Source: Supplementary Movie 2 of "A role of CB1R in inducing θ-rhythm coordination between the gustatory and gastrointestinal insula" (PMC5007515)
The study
The authors use voltage-sensitive dye imaging in rat brain slices to test how the fasting-related lipid anandamide (AEA), which activates CB1 cannabinoid receptors, affects activity in the gustatory insula (Gu-I) and the neighbouring autonomic insula.

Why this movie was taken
It shows a slice (350 µm thick, young rat) stained with RH414 and bathed in 3 µM AEA. The movie opens with a trans-illuminated image labelling the agranular insula (AI), Gu-I, and the gastrointestinal (GI-Au-I) and cardiovascular (CV-Au-I) autonomic insula, from rostral (left) to caudal (right); MCA, middle cerebral artery; thick dashed line, pia mater. The arrowhead sits on the labelled GI-Au-I/CV-Au-I border. Then pseudocolour ΔF/F0 is overlaid: green to red, above baseline (excitation); blue, below baseline (inhibitory, negative signal). The zero level was reset using a recording made with the GABA-B receptor blocker CGP55845; the blocker is absent here. Camera sampling 8 ms; printed clock reaches 1600 ms. Scale bar 1 mm.

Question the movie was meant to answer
With AEA present, where and when do signals above and below baseline appear across these insular areas, and how are they related in space and time?

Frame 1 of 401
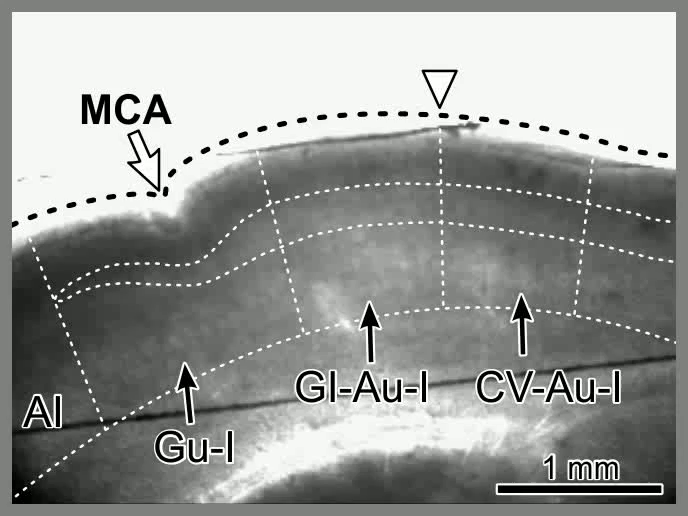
This slice keeps a strip of rat insular cortex alive with its local circuitry. From rostral to caudal, it contains the agranular insula (AI), the gustatory insula (Gu-I), and the gastrointestinal and cardiovascular autonomic insula (GI-Au-I, CV-Au-I). The thin contours probably bracket granular layer IV: the band is broad in the autonomic areas, narrows through Gu-I beneath the pial notch at the middle cerebral artery, and ends at the AI border, as expected where granule cells drop out. The lowest contour probably marks the deep limit of the cortex. About half a millimetre of tissue separates it from the bright band, probably the fibre-rich external capsule. In rat, the claustrum lies between insula and capsule [PMC4033163], so this strip is probably claustrum rather than white matter.

In cortex generally, pyramidal cells excite one another within and across areas, while GABAergic interneurons restrain them, quickly through GABA-A receptors and slowly through GABA-B receptors. CB1 receptors sit largely on axon terminals. In mouse insula a CB1 agonist reduces GABA release onto layer V pyramidal cells [PMC7189234], so anandamide could loosen inhibition and let taste and visceral areas interact. RH414 sits in membranes and reports the pooled voltage of many neurons and processes. GABA-B receptors are unblocked here, so slow inhibition remains available to pull the signal below the reset zero.

Anandamide is already in the bath, but this trans-illuminated image shows anatomy only. No ΔF/F0 is overlaid, so the network's activity cannot yet be judged.

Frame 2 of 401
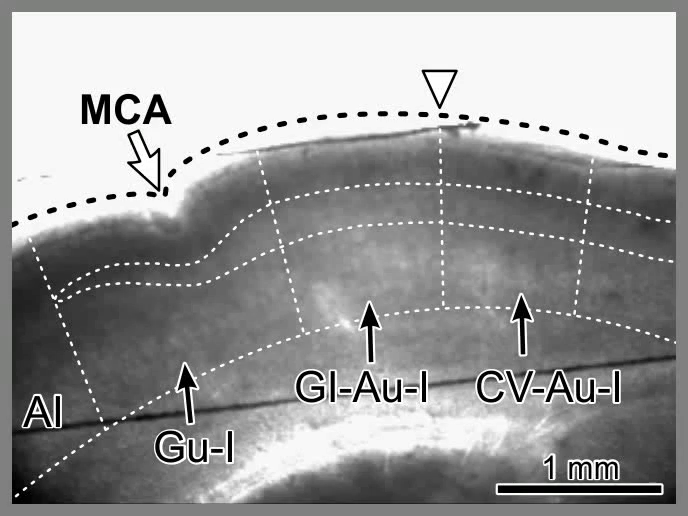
The insular slice shows no physiological change here: this is still the trans-illuminated anatomical view, with the agranular, gustatory and autonomic areas and their layers exactly as before. Voltage changes in neurons would be reported by RH414 as ΔF/F0, and no such map or clock is present yet. The faint difference in grain within Gu-I comes from video compression and says nothing about membrane potential.

The neurons may well be active in anandamide at this point, but a static transmitted-light picture cannot show it, so this stillness should not be read as a silent or inhibited network. What it does provide is the anatomical reference against which later excitation or below-baseline signals can be assigned to Gu-I, GI-Au-I or CV-Au-I, and to superficial or deep layers.

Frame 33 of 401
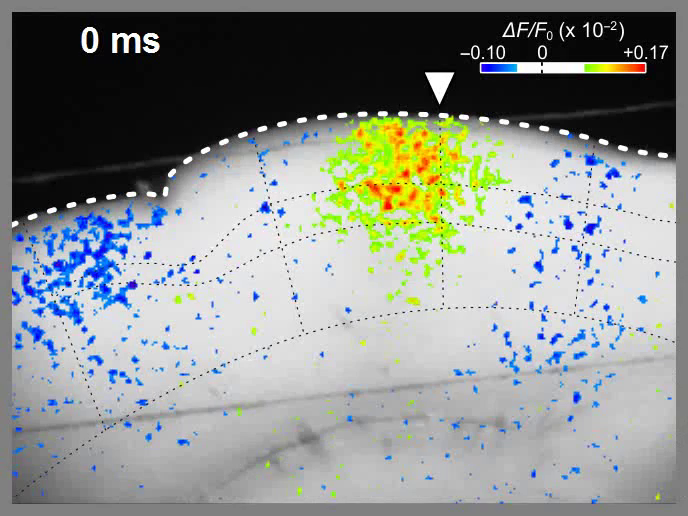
Neurons in GI-Au-I are already depolarised as the voltage map begins at 0 ms, so this is an event caught in progress and its onset is unseen. The above-baseline RH414 signal is strongest from the superficial layers into layer IV beside the GI-Au-I/CV-Au-I border. It weakens in the deep layers and spills a little into rostral CV-Au-I, as expected if recurrent pyramidal cell connections in layers II/III sustain it and pass it laterally. No stimulus is shown, so the activity may be self-generated.

At the same moment, rostral Gu-I and the adjoining AI sit below baseline, mainly in superficial to middle layers, with sparser negative signal in caudal CV-Au-I. Because zero was set with GABA-B receptors blocked, slow GABA-B hyperpolarisation is a likely cause, though reduced excitatory drive could contribute. The sparse negative signal continues below the cortex beneath CV-Au-I, where it could come from probable claustrum, scattered light or noise. One time point cannot show whether the GI-Au-I excitation drives the rostral inhibition.

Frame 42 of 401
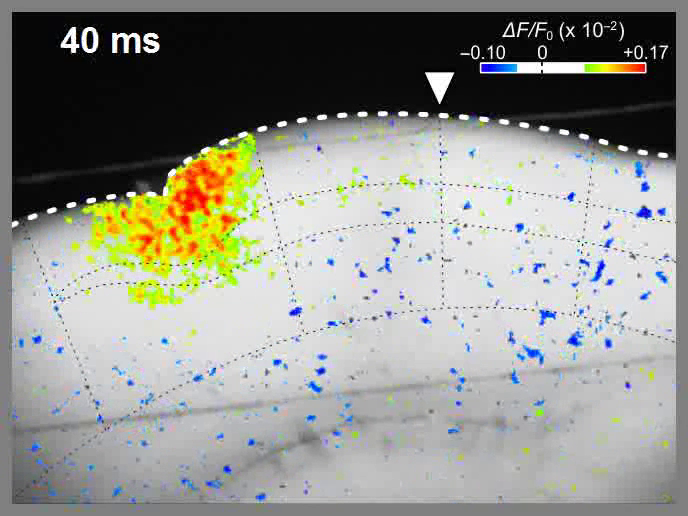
Neurons in caudal Gu-I begin a fresh burst while the GI-Au-I burst is still dying away. GI-Au-I neurons repolarise from 0 ms, leaving only sparse above-baseline signal. At 16 ms, before that decay is complete, superficial caudal Gu-I depolarises just behind the MCA notch. By 40 ms it is strongly excited, with activity spreading rostrally through the upper layers, into layer IV and weakly below. It stops sharply at the GI-Au-I border.

Nothing here shows that GI-Au-I triggers this burst. Gu-I could generate it, or receive GI-Au-I input through longer-range axons. The visible gap between the areas is partly a matter of the zero level: in the same recording shown without the reset, weak depolarisation still fills rostral GI-Au-I almost up to Gu-I at this time. Once ignited, local recurrent excitation probably carries the burst across Gu-I. Anandamide could help by reducing GABA release through CB1, but this recording alone cannot test that.

The below-baseline signal in rostral Gu-I fades before excitation reaches it, and also fades in AI, which shows little excitation. Waning inhibition may therefore open the path. Loss within about 40 ms could be the tail of GABA-B hyperpolarisation, or a network trough ending. Sparse negative signal persists in caudal CV-Au-I.

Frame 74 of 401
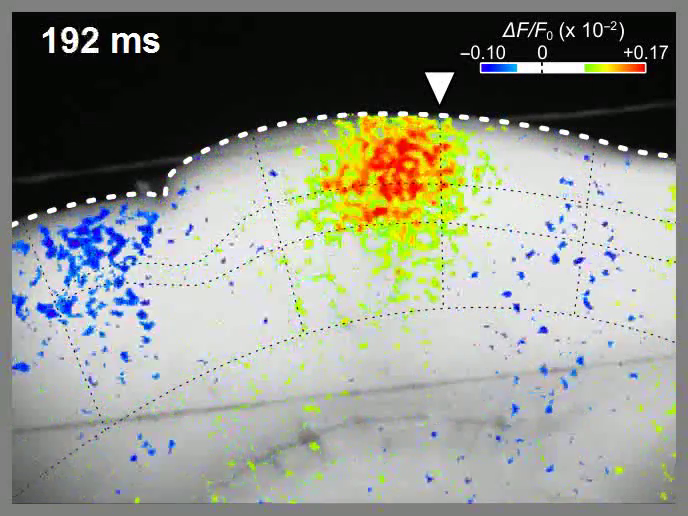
The insula completes what looks like one cycle, as the Gu-I burst travels caudally into GI-Au-I. Gu-I excitation deepens through layer IV and spreads into AI and the deep layers. It peaks in rostral upper Gu-I near 112 ms and in caudal and deep Gu-I near 130–136 ms. Meanwhile superficial GI-Au-I falls below baseline from about 56–64 ms, most strongly at 88–104 ms.

That negative signal retreats caudally, reaching the CV-Au-I border by 120 ms, and from 128–136 ms excitation crosses from Gu-I into upper GI-Au-I behind it as a continuous wave. It crosses GI-Au-I at roughly 30–40 mm/s. By 168 ms the GI-Au-I neurons dominate while Gu-I repolarises rapidly, and at 192 ms rostral Gu-I and AI are below baseline, much as at 0 ms.

A rhythm with a period a little over 190 ms (about 5 Hz) now looks possible, though one cycle cannot establish it. GABA-B inhibition following GI-Au-I's own previous burst could delay the wave's entry; inhibition recruited by active Gu-I could too. CV-Au-I joins weakly in two parts. Its caudal part is sparsely excited near 100 ms with Gu-I and turns negative with the GI-Au-I burst, whereas its rostral edge lights up at 192 ms as the fringe of that burst. Strong excitation largely halts at the border.

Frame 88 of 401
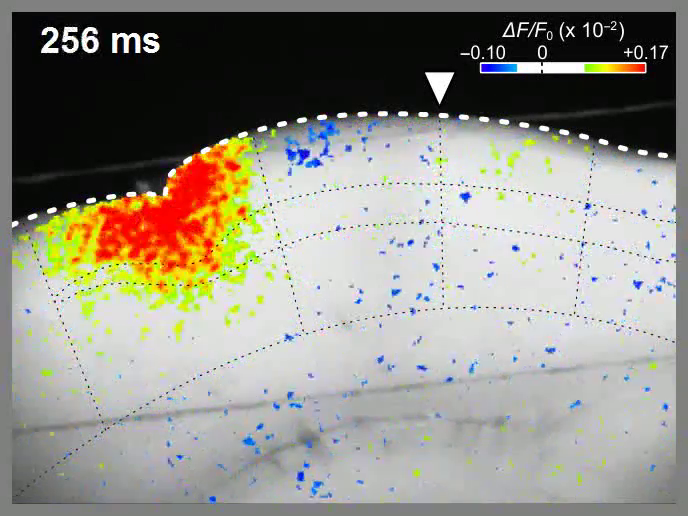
The insular network starts a second cycle that closely repeats the first, which strengthens the case for a rhythm. GI-Au-I neurons repolarise, most steeply by 216 ms, just as superficial caudal Gu-I lights up behind the MCA notch. This is the same ignition site as at 16 ms, 200 ms later, giving a rate of 5 Hz. The burst again builds locally rather than arriving as a visible front from GI-Au-I, so Gu-I may be the pacemaker. By 256 ms excitation fills the upper layers and layer IV, with little reaching the deep layers.

The below-baseline signal in rostral Gu-I and AI fades from the surface first, before excitation arrives from caudal Gu-I. Ignition begins outside that zone, so waning inhibition probably permits the rostral spread more than it triggers the burst.

A negative patch returns in superficial GI-Au-I beside Gu-I, where it also began in the first cycle. This part of GI-Au-I fired about 100 ms earlier and repolarised before the caudal part, so delayed GABA-B hyperpolarisation after its own burst fits. Inhibition recruited by the neighbouring Gu-I burst remains possible.

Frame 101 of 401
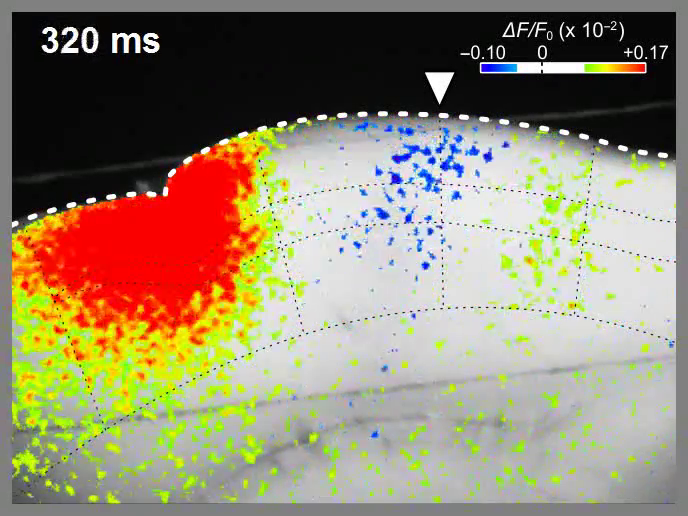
Gu-I reaches the strong phase of its second burst while GI-Au-I is held below baseline. In Gu-I, recurrent excitation probably drives the spread from the upper layers through layer IV into the deep layers and AI. The RH414 display saturates, so the exact peak is hidden. Weak positive signal also grows below the cortex, mostly beneath AI and Gu-I, where probable claustrum may join or light from the burst may scatter.

The GI-Au-I trough grows from its superficial rostral edge, is strongest around 288–304 ms (about 200 ms after the first), then clears rostrally and shifts to the CV-Au-I border by 320 ms. This path repeats the earlier Gu-I-to-GI-Au-I wave some 130 ms later, a delay suited to GABA-B hyperpolarisation, so that explanation now gains weight over inhibition recruited by Gu-I alone. Gu-I's growth alongside the trough keeps both possible.

Sparse excitation again appears across the layers of caudal CV-Au-I, beyond the trough, at the same phase of the Gu-I burst as in the first cycle. It therefore appears weakly in phase with Gu-I. A few positive specks now enter rostral GI-Au-I, where inhibition has lifted.

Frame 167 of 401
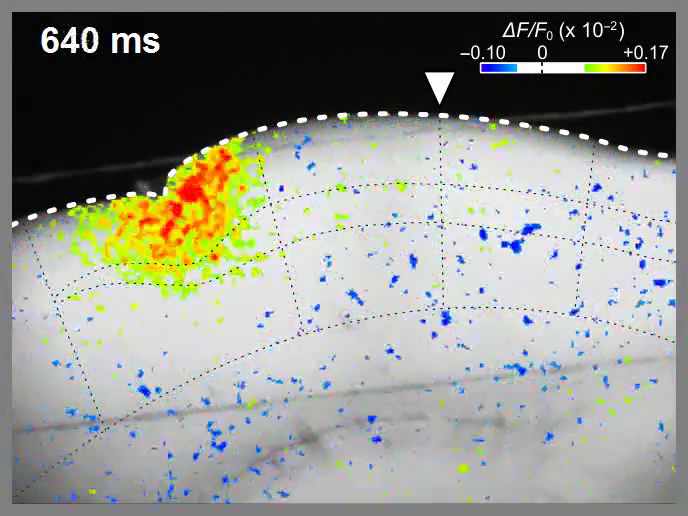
The insular network keeps a steady rhythm of about 5 Hz, with caudal Gu-I re-igniting near 416 and 616 ms at almost the same strength, so the bursts neither escalate like a seizure nor run down. Both GI-Au-I bursts in this stretch keep the same order. In the later one, Gu-I saturates by 488 ms as GI-Au-I falls below baseline, a continuous wave enters GI-Au-I by 528 ms while rostral Gu-I repolarises first, and AI and rostral Gu-I are below baseline at 592 ms.

CV-Au-I now looks locked to the rhythm, but in two parts. Its rostral edge is depolarised near 392 and 584 ms as the fringe of the GI-Au-I burst. Its caudal part is sparsely excited with Gu-I at 488–512 ms, then goes below baseline at 592–616 ms, during and after the GI-Au-I burst. Having barely fired, caudal CV-Au-I probably owes little of this to its own delayed GABA-B inhibition; interneurons recruited by GI-Au-I, or lost excitatory drive, fit better. Inhibition recruited from neighbours therefore regains weight. Negative signal below the cortex at these times returns each cycle, so slow drift does not explain it; scattered light or probable claustrum could, which makes the deep CV-Au-I signal less certain.

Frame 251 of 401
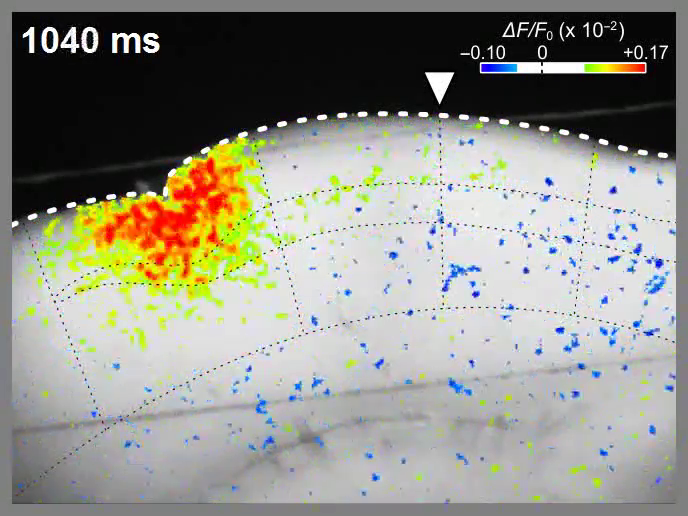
The insular network keeps its sequence of Gu-I then GI-Au-I at about 5 Hz, and the phase has hardly slipped: caudal Gu-I re-ignites near 808 and 1008 ms, while GI-Au-I is still repolarising, and is slightly further into its burst at 1040 ms than at 640 ms. Each cycle repeats the known order. In the later one, the GI-Au-I trough is deepest near 896 ms, the wave enters there by 928 ms, and AI and rostral Gu-I are below baseline at 992 ms. That last trough trails its own area's burst by roughly 70–100 ms, compatible with GABA-B hyperpolarisation.

Caudal CV-Au-I is again sparsely excited with Gu-I (896–920 ms), then negative after GI-Au-I takes over (992–1016 ms). This makes global drift a weaker explanation.

Deep Gu-I neurons stay depolarised at 968 ms after the rostral upper layers have repolarised, and strong excitation covers more of the deep layers than in the first three cycles. The rostral Gu-I trough is weaker too. This could be a slow growth of the burst or a slow upward drift of the signal at this end of the slice. Positive signal below Gu-I, in probable claustrum and beyond, grows and shifts caudally with the burst, so it may include real depolarisation rather than only noise, though scattered light remains possible.

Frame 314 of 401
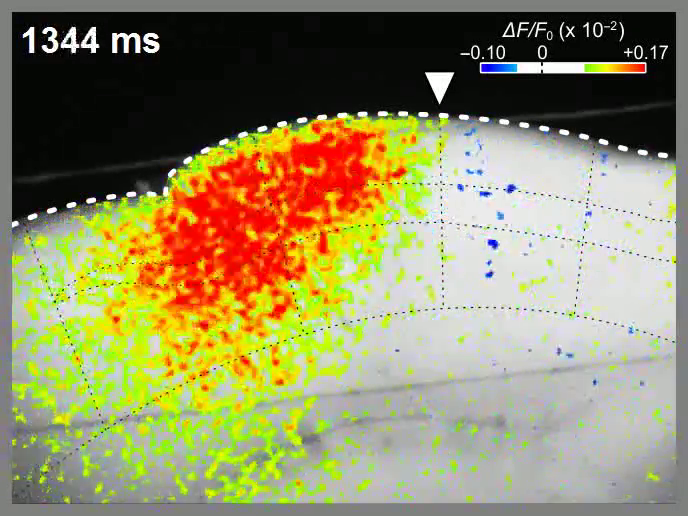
The insular network keeps its sequence, and its timing has not visibly changed: at 1344 ms excitation spans the Gu-I/GI-Au-I border almost exactly as at 1144 ms, so the period remains near 200 ms. Gu-I still ignites just behind the MCA notch, near 1208 ms, while GI-Au-I signal fades. The wave also enters GI-Au-I as briskly as before: rostral GI-Au-I passes from sparse to nearly complete excitation in about 16 ms, from 1312 to 1328 ms, about 100 ms after Gu-I ignites.

The below-baseline signal again travels caudally ahead of the excitation, from rostral GI-Au-I (1272 ms) to the CV-Au-I border (1320 ms) and thinly into rostral CV-Au-I (1344 ms). Rostral CV-Au-I behaves as the weak end of the GI-Au-I wave, with excitation straddling the border near 1192–1216 ms.

Caudal CV-Au-I does something different. It is negative at 1192–1216 ms, as the GI-Au-I burst ends, and is weakly excited through its layers at 1272–1304 ms with Gu-I. The rhythm nearly vanishes between the two parts of CV-Au-I and reverses phase, most abruptly in the deep layers, which argues against one wave simply slowing as it crosses. Caudal CV-Au-I may share a weak drive with Gu-I, or be released whenever inhibition recruited by GI-Au-I lifts.

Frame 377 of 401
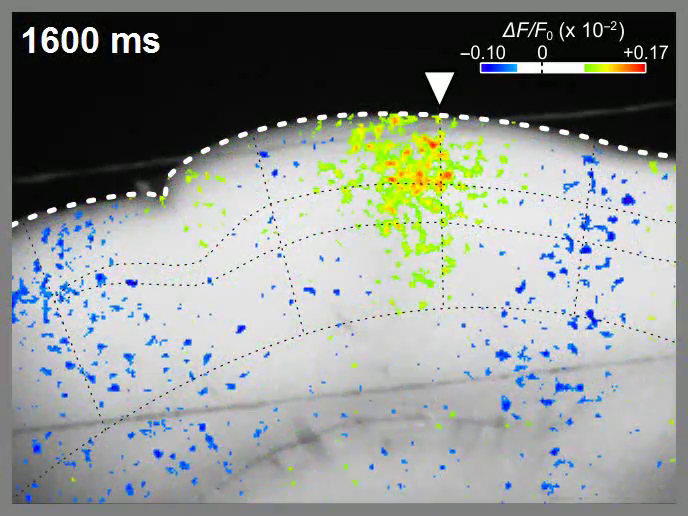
The insular network completes another nearly 200 ms cycle, with no sign of running down. Gu-I excitation fills the upper layers by 1448 ms and saturates the display by 1496 ms, while GI-Au-I lies below baseline and caudal CV-Au-I is again weakly excited with Gu-I. The excitation sweeps into rostral GI-Au-I by 1520 ms and dominates there by 1552 ms as rostral Gu-I repolarises.

The trough moves ahead of this wave, from GI-Au-I to the CV-Au-I border (1520 ms). The fading excitation follows, weakly straddling that border. Caudal CV-Au-I is negative from about 1576 to 1600 ms, so it again opposes GI-Au-I and swings with Gu-I. Negative signal in the tissue below still makes its deep signal uncertain. Strong excitation covers more of deep Gu-I than in the early cycles, through real growth or slow drift.

At 1600 ms, sparse superficial depolarisation behind the MCA notch probably marks the next Gu-I ignition, on time for the rhythm, while AI and rostral Gu-I remain below baseline. Ignition therefore need not await full recovery there. A Gu-I pacemaker whose bursts invade GI-Au-I, delayed by inhibition there, fits well, but anandamide's role needs a control. The clock stops here, so the unchanging map is a held image, not sustained activity.

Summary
The insular slice sustains a rhythm in which each burst starts in Gu-I and travels caudally into GI-Au-I, every 199 ms on average (5 Hz). GI-Au-I is already active at 0 ms, so the first onset is unseen. Superficial caudal Gu-I then ignites behind the MCA notch eight times, near 16, 216, 416, 616, 808, 1008, 1208 and 1408 ms, and probably again at 1600 ms. Recurrent pyramidal excitation probably spreads each burst through the upper layers into layer IV, AI and, more weakly, the deep layers. GI-Au-I dips below baseline as Gu-I peaks (about 96, 300, 496 and 896 ms, for example). About 100 ms after each ignition a continuous wave enters GI-Au-I (about 129, 526, 921 and 1516 ms) and crosses it at roughly 30–40 mm/s while Gu-I repolarises. AI and rostral Gu-I then go negative (192, 592, 992, 1600 ms). CV-Au-I joins only weakly. Timing is steady, but strong excitation covers more of deep Gu-I late in the record (36% against 20%) and the rostral Gu-I trough shrinks, through growth or drift. A Gu-I pacemaker driving GI-Au-I, with GABA-B inhibition delaying entry, fits best. Anandamide may loosen GABA release through CB1, but this movie does not test that.

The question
The movie answers where and when clearly, but mechanism only partly. Signals above baseline run from Gu-I into GI-Au-I. Signals below baseline occupy the areas out of phase with the burst: superficial GI-Au-I while Gu-I fires (frame 88, 256 ms), then AI and rostral Gu-I while GI-Au-I fires (frames 33 and 377). The GI-Au-I trough travels caudally ahead of excitation in every cycle. Caudal CV-Au-I is weakly positive with Gu-I and negative with GI-Au-I, less reliably, because tissue below the cortex carries a similar rhythmic signal.

The negative signal depends on the zero: the same recording without the reset (Movie 1) shows almost no GI-Au-I trough. It is thus CGP-sensitive by construction, which supports a GABA-B origin but is not independent proof. In the companion recording with CGP55845 (Movie 3), the rhythm stays near 5 Hz, the trough nearly disappears and GI-Au-I joins sooner, about 77 rather than 100 ms after Gu-I. GABA-B inhibition therefore probably holds back the wave rather than setting the rhythm. Anandamide's role needs drug-free and CB1-blocked recordings; at higher doses it can also engage TRPV1 [PMC6387754], whose activation is reported to coordinate these areas at theta rate [PMC4717328].

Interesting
1. Excitation crosses from Gu-I to GI-Au-I as a continuous wave, but none is seen travelling back before Gu-I re-ignites. This could mean an independent Gu-I pacemaker or hidden feedback from GI-Au-I. I am confident of the order, less of independence, since without the reset weak GI-Au-I depolarisation reaches nearly to Gu-I at ignition. Cutting the tissue between the areas, or local glutamate block, would test it.

2. Caudal Gu-I behind the notch is a fixed ignition site, active at 1600 ms while rostral Gu-I is still negative. It may hold intrinsically bursting neurons or receive the strongest GI-Au-I input. I am fairly confident of the site. Patch recordings and local silencing could separate these.

3. Caudal CV-Au-I swings weakly with Gu-I and against its neighbour GI-Au-I, with a near-silent zone and phase reversal between. The excitation still fails to invade with GABA-B receptors blocked, so weak connections or fast GABA-A inhibition may protect cardiovascular cortex better than GABA-B inhibition does. My confidence is moderate, since the signal is about a tenth of Gu-I's. Local GABA-A block and patch recordings there would test it.

